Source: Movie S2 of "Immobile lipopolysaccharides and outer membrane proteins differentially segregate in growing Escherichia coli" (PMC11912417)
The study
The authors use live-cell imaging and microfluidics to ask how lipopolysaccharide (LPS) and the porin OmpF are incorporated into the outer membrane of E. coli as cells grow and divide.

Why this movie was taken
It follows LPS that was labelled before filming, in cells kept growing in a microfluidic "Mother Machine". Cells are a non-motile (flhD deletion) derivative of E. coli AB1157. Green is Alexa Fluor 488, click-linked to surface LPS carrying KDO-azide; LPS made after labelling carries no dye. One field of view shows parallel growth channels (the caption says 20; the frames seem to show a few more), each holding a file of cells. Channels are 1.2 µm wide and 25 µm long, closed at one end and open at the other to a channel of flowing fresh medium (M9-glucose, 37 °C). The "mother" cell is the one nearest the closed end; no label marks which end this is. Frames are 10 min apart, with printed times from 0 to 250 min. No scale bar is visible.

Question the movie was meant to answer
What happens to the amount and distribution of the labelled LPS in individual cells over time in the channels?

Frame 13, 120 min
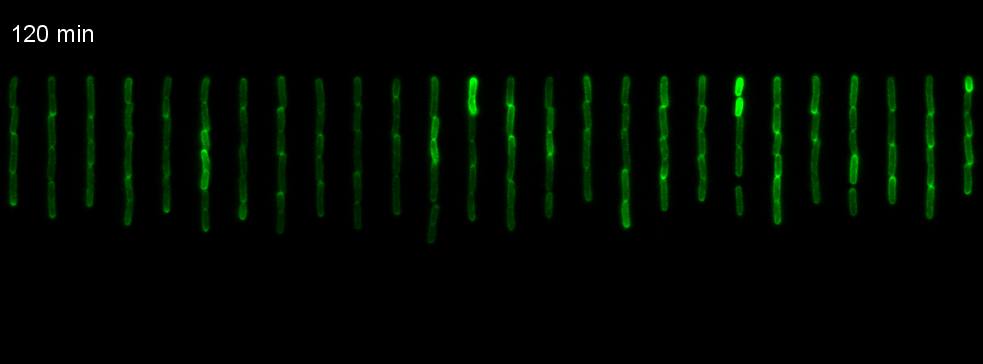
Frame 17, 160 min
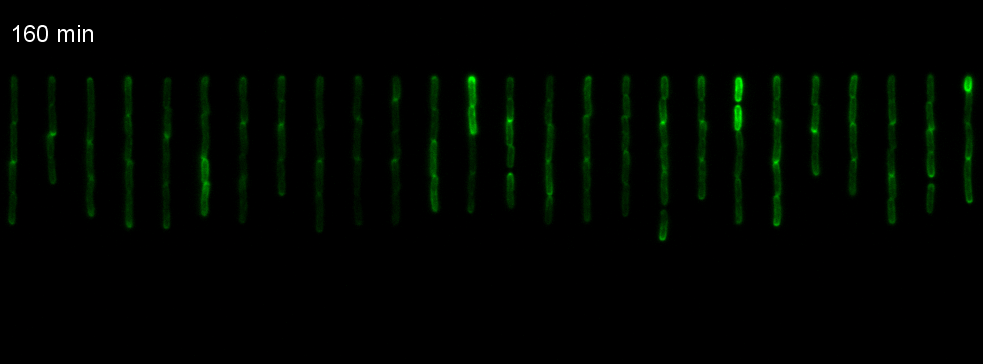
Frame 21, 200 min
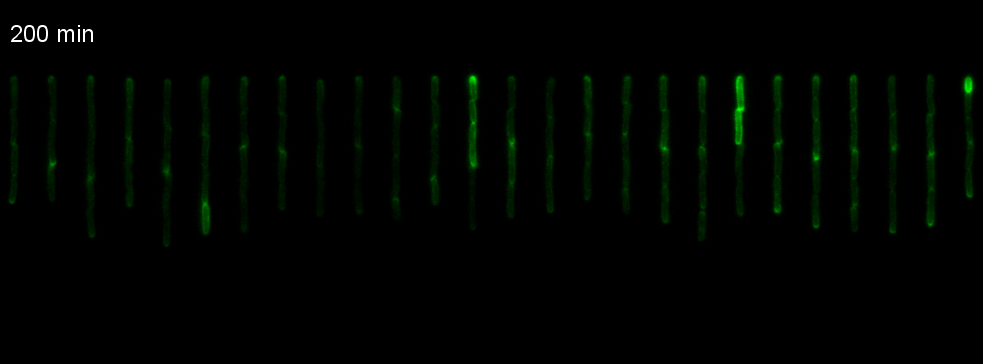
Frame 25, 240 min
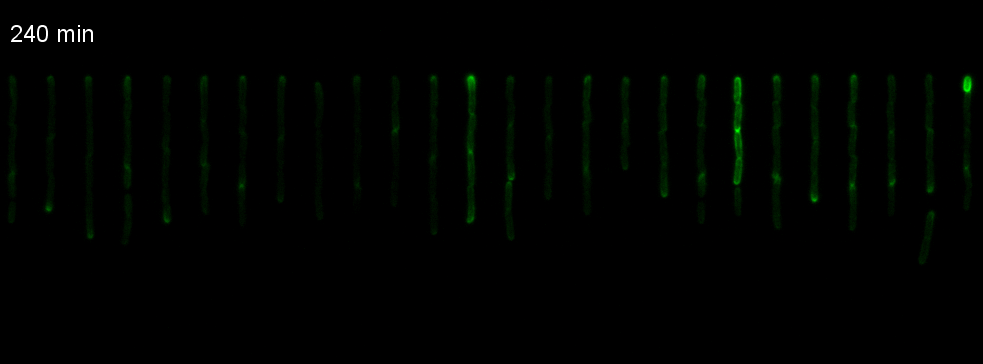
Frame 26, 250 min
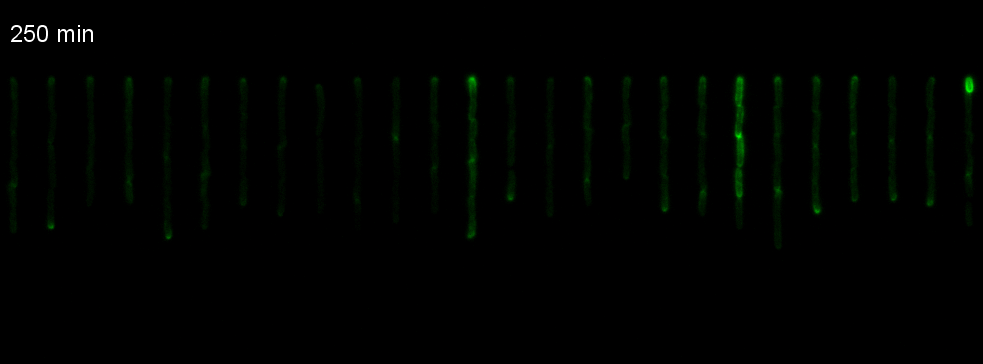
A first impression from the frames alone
A junction that first appears during filming becomes the brightest in its lineage, although new division poles are expected to be dark. Seen: through 110 min the saturated mother looks like one body. It appears as two bodies with a dark gap at 120 min and again at 160 min. From about 200 to 250 min the junction between the two halves is the brightest point of the clone, while later sister junctions are faint. The 13th file's bright mother lineage has no equally dominant middle junction. The notes call this junction 'older' and do not reconcile that with its first appearance at 120 min. Inference: saturation may have hidden a finished septum or two short cells at labelling (the mother is about as long as two of the shortest cells). Otherwise, poles born during filming can keep or gather old LPS in a heavily labelled lineage, which would weaken the simple old-pole rule.

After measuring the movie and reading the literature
New cell ends lose old LPS more slowly
In one brightly labelled bacterial family, the meeting point of two cell ends made during filming became the brightest spot; in all eight families traced such spots faded more slowly than the cell bodies, but only in this one did the spot outshine the oldest cell end.

What could not be settled comes first. Saturation cannot be undone in this 8-bit movie, no clean bleaching correction exists, and single separated poles could be followed in only one lineage. Poles are not frozen either: seven of eight film-born junctions lost 34-55% of their signal in 70-110 min.

The observation stands. In the 20th file one junction can be followed to 250 min; the saturated outline first narrows at 90 min and gaps at 120. It ends as the brightest point of its clone.

Was it hidden from the start? The paper's Movie S3 shows the same field in transmitted light, and only one channel offset fits. There the mother's outer boundary is resolved from about 10 min, while an inner boundary is distinct only from 100 min. The 0-20 min phase frames are too poor to decide, but length at division fits one ordinary cell. Birth during filming is likely, not proven, in this single cell.

Does it break the old-pole rule? Mostly not. In 8 of 8 lineages the film-born junction began near the brightness of its flanks and faded more slowly than they did; 5 of 5 junctions present at 0 min behaved likewise. A septum made when the clone had lengthened about 1.4-fold inherits much label, dilutes slowly afterwards, and two touching ends add. Later septa are made from dimmer envelope. That reduced LPS insertion is the cause is inferred, not tested here.

This lineage is nevertheless extreme. Its junction kept 0.89 of its signal, against 0.45-0.66 elsewhere, and ended 1.27 times the closed end, against 0.41-0.91 in the other seven. Its contact-frame signal rises at times, which would suit gathering. But with the poles apart, at 160 and 220 min, each declines, by 17-25% in summed signal, so contact geometry and clipping are simpler. At 220 min the film-born poles (214, 193) slightly exceed the older ones (168, 165); blur explains part, and it is one frame.

Dark new poles are expected for proteins inserted at the septum. The paper says LPS insertion is widespread with poles the exception, and SI Fig. S15A arrows label at junctions without birth times; Figs. 2 and 4 do not time poles. The rule is in print: PMC3459847 for LamB and PMC11898776 for LPS. PMC13590524 reports no polar enrichment of old LPS, against the trend here. What is left is one unexplained outlier, which unclipped images would resolve.

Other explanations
(1) Two short cells or a closed septum hidden by saturation: about 10%. For: clipped images, poor phase at 0-20 min, and the J/closed-end value of 1.27 resembles some junctions present at 0 min (1.58, 1.68, 2.17 in three of five). Against: no distinct inner boundary or clear notch until 90-100 min; division at about 35 px (about 5 µm, scale inferred) fits SI Fig. S16A. (2) Gathering of old LPS at the pole: about 7%. For: contact-frame sum rises 190-200 and 220-230 min, and new poles slightly exceed older ones at 220 min. Against: the only two frames with the poles apart show a decline; 7 of 7 other film-born junctions fall by 34-55%. (3) Overlap and tilt of touching ends without slower dilution: about 6%. For: contact frames are brighter than gap frames. Against: newborn and time-0 junctions overlap too yet begin near 1; separated poles at 220 min exceed both bodies. (4) Mis-trace: under 2%. (5) Bleaching, focus or duplicated frames: cannot produce a within-frame ratio rise in 8 of 8; no duplicates, frame 20 has a raised background.

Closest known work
Nearest: PMC3459847 (opened, passages): LamB in E. coli; material put in near midcell stays once the region becomes a new pole, because insertion at poles is low, and cylinder material is trapped in the inert polar region. Same rule; reporter is a protein. PMC11898776 (opened, passages): new LPS goes to cylinder and division site and reaches poles only as they form; original poles stay labelled. Same molecule and rule; passages read do not follow a film-born pole's retained label. PMC13590524 (opened, passages): no polar enrichment of old LPS under its conditions, in tension with 13 of 13 junctions here. PMC13043748 (opened, passages): LPS confinement by FRAP; passages read have no pole-age analysis. PMC9242858 (search listing only): protein binary partitioning, likely source of the dark-new-pole expectation. Left as new: only direct LPS counts for film-born junctions (8 of 8), and one unexplained outlier.

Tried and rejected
Back-tracing before 140 min jumped to the closed end and was dropped. Phase gradients at 0-20 min cannot decide the septum question. Bleaching control: the non-growing channel 26 cell fell from 45544 to 27018 over 250 min (41%), but starts clipped and its window includes halo and perhaps a neighbour, so no correction was made; bleaching may account for some pole loss. A search for gap frames, to measure single poles elsewhere, found one usable gap in channel 13 (170 min) and channel 20's 160 min gap; its strict threshold missed the 220 min gap. So a repeat single-pole decay measurement exists in 1 of 8 lineages only. Two more film-born junctions (channel 12 second cell, channel 20 second generation) had too few clean points to count. Birth times in seven channels were read by eye. My earlier wording that poles are nearly inert was too strong and is withdrawn.

